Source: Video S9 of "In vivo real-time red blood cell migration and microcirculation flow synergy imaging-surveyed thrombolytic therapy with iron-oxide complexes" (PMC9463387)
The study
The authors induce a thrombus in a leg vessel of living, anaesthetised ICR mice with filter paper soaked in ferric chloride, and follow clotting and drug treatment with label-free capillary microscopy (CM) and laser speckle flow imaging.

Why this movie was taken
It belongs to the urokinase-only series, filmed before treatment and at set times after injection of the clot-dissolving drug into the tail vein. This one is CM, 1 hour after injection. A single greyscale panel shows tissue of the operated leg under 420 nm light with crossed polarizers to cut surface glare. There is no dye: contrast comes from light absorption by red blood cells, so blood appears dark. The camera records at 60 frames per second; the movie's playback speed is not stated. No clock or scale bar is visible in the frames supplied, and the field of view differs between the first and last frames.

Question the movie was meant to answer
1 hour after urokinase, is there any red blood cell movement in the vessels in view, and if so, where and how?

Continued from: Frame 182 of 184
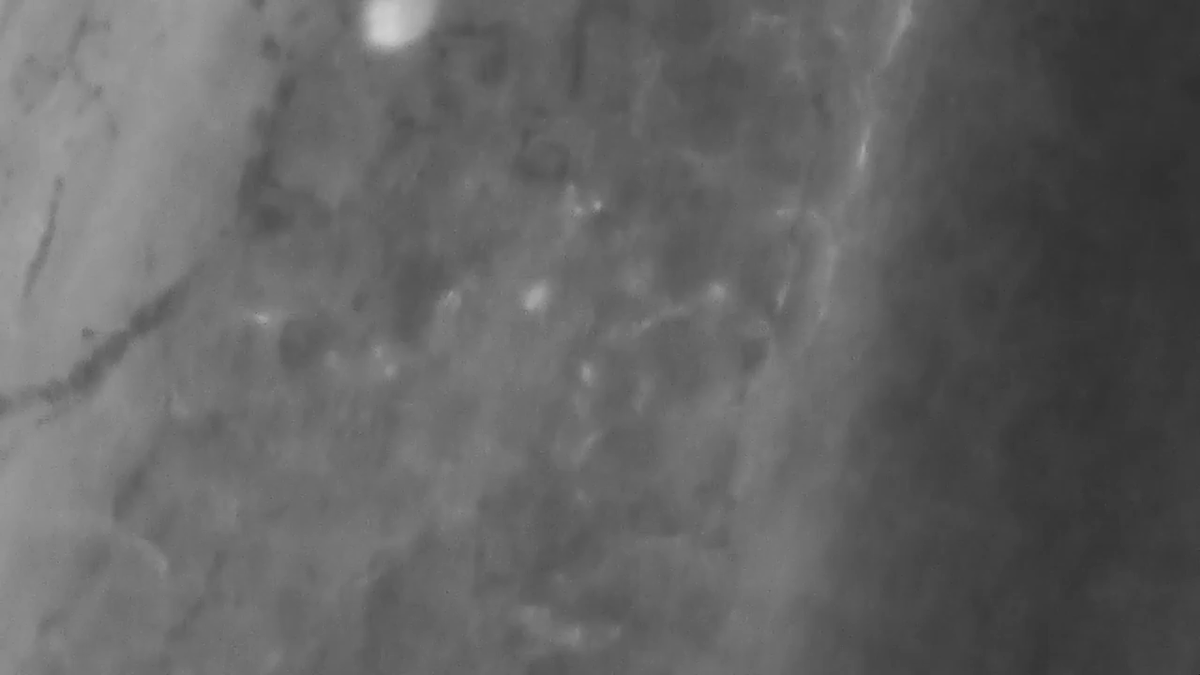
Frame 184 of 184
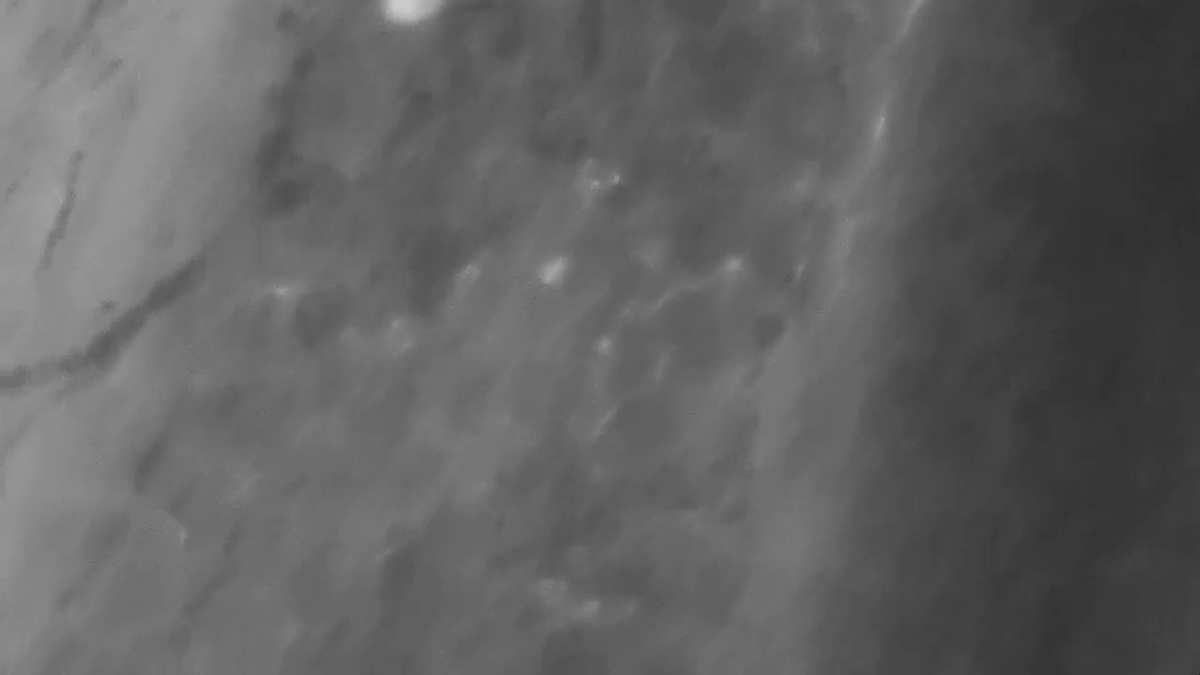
The red cells show no movement of their own as the movie ends, while the leg's small lengthwise drift turns into a slightly faster oblique one. The vessel in the pale zone, the dark spot beside it, the clump at the tissue border and the bright spots all travel by nearly the same amount, so this is again bulk motion, probably from moving the leg or stage. The drift now runs close to the axis of the vessel's upper part, so small slip there would be hard to separate. Its beaded outline looks smoother, probably from smear rather than rearranging red cells.

I gave the fixed thickenings of this vessel too much weight: its outline would stay put even with blood flowing inside.

Overall, the vessels still hold red cells one hour after urokinase and none shows flow. Broken columns in another leg, recorded before drug treatment in this study, do visibly stream, so blood moving like that would have been seen in the small segmented vessels here. Stalled blood is the best reading for them; evenly packed or very fast flow remains possible in the larger, uniformly dark ones, and residual clot cannot be told from blood held by a blockage elsewhere.

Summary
In the mouse leg, red cells and plasma normally pass from arterioles through capillaries to venules. Ferric chloride damages the vessel wall, stripping endothelium (PMC4116643), and in other work triggers a platelet and fibrin clot; urokinase makes plasmin, which cuts fibrin. One hour after the drug, red cells still darken several vessels, but none visibly moves along its lumen. In frames 1–18, broken capillary columns keep their pattern exactly. The view then shifts sideways (19–29), slows and turns back near 30, undoes about half of that shift, and moves lengthwise from about 45. By the end it has travelled more than two view-heights along the leg without returning. Other recordings of the study also travel lengthwise, so an operator scanning the leg is likelier than breaths or twitches. An abrupt edge in the well-defined vessel travels with the tissue (27–62). In the calmest views (about 79–144), this vessel's light and dark bands and its oblique branch stay put. Further travel (147–178) reveals small vessels in the pale tissue, also without movement, and another blood-filled vessel by 182–184. Times are frame numbers because playback speed is unknown. Twenty frames repeat the one before (33–35, 50–51, 59–61, 107–109, 131–133, 155–157, 175–177), so timing is uneven and those halts are not tissue at rest.

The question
Mostly answered: no red cell movement separate from tissue motion was found in any vessel that could be tested. The best evidence is frames 1–18 (broken capillary columns), 27–32 (edge and oblique vessel), 79–144 (main vessel and oblique branch) and 158–173 (small vessels of the pale tissue). In these, the vessels change about as little as the tissue around them. In Video S13, another leg recorded before drug treatment, broken columns visibly stream and change far more than the tissue. Stalled blood is therefore the best reading for the segmented vessels. Frames 20–26, 45–47, 147 and 174–179 are dominated by bulk motion or repeats and cannot test flow. Slow creep, or fast or evenly packed flow in uniformly dark vessels, could be missed; in Video S1, recorded after the skin was opened, the large dark vessel also shows no clear internal movement. The broad dark band shows no resolvable red cells. The movie shows no restored flow, but cannot prove stasis everywhere or locate a clot.

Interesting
1. The well-defined vessel has an abrupt paler-to-darker edge (frames 23–62). A weaker step continues into tissue beside the vessel at the same level, so covering tissue is likelier than the end of a stalled red cell column, though image compression may sharpen it. Confidence that it stays fixed is high; its cause is uncertain. Labelled plasma plus fibrin and platelet antibodies, with depth imaging, would separate these.

2. Fine vessels contain broken columns (frame 1), while the well-defined vessel is mostly densely filled. In Video S13 similar broken columns are flowing, so breaks alone do not mean clot; here they are held still. Red cells may have been caught as they were distributed when flow stopped, or focus may break up some thin vessels. Confidence is low to moderate. Tracking labelled red cells and plasma in the same vessels before and after injury would test this.

3. Small vessels on both sides of the broad band show no flow (frames 86–130, 158–173). If the band is the injured vessel, which is only probable, blockage there could starve its neighbours; local clotting, spasm or low perfusion under anaesthesia are alternatives. Confidence is low. Uninjured-leg controls, band identification by ultrasound, and longer recordings of one fixed field with fibrin labelling would help.

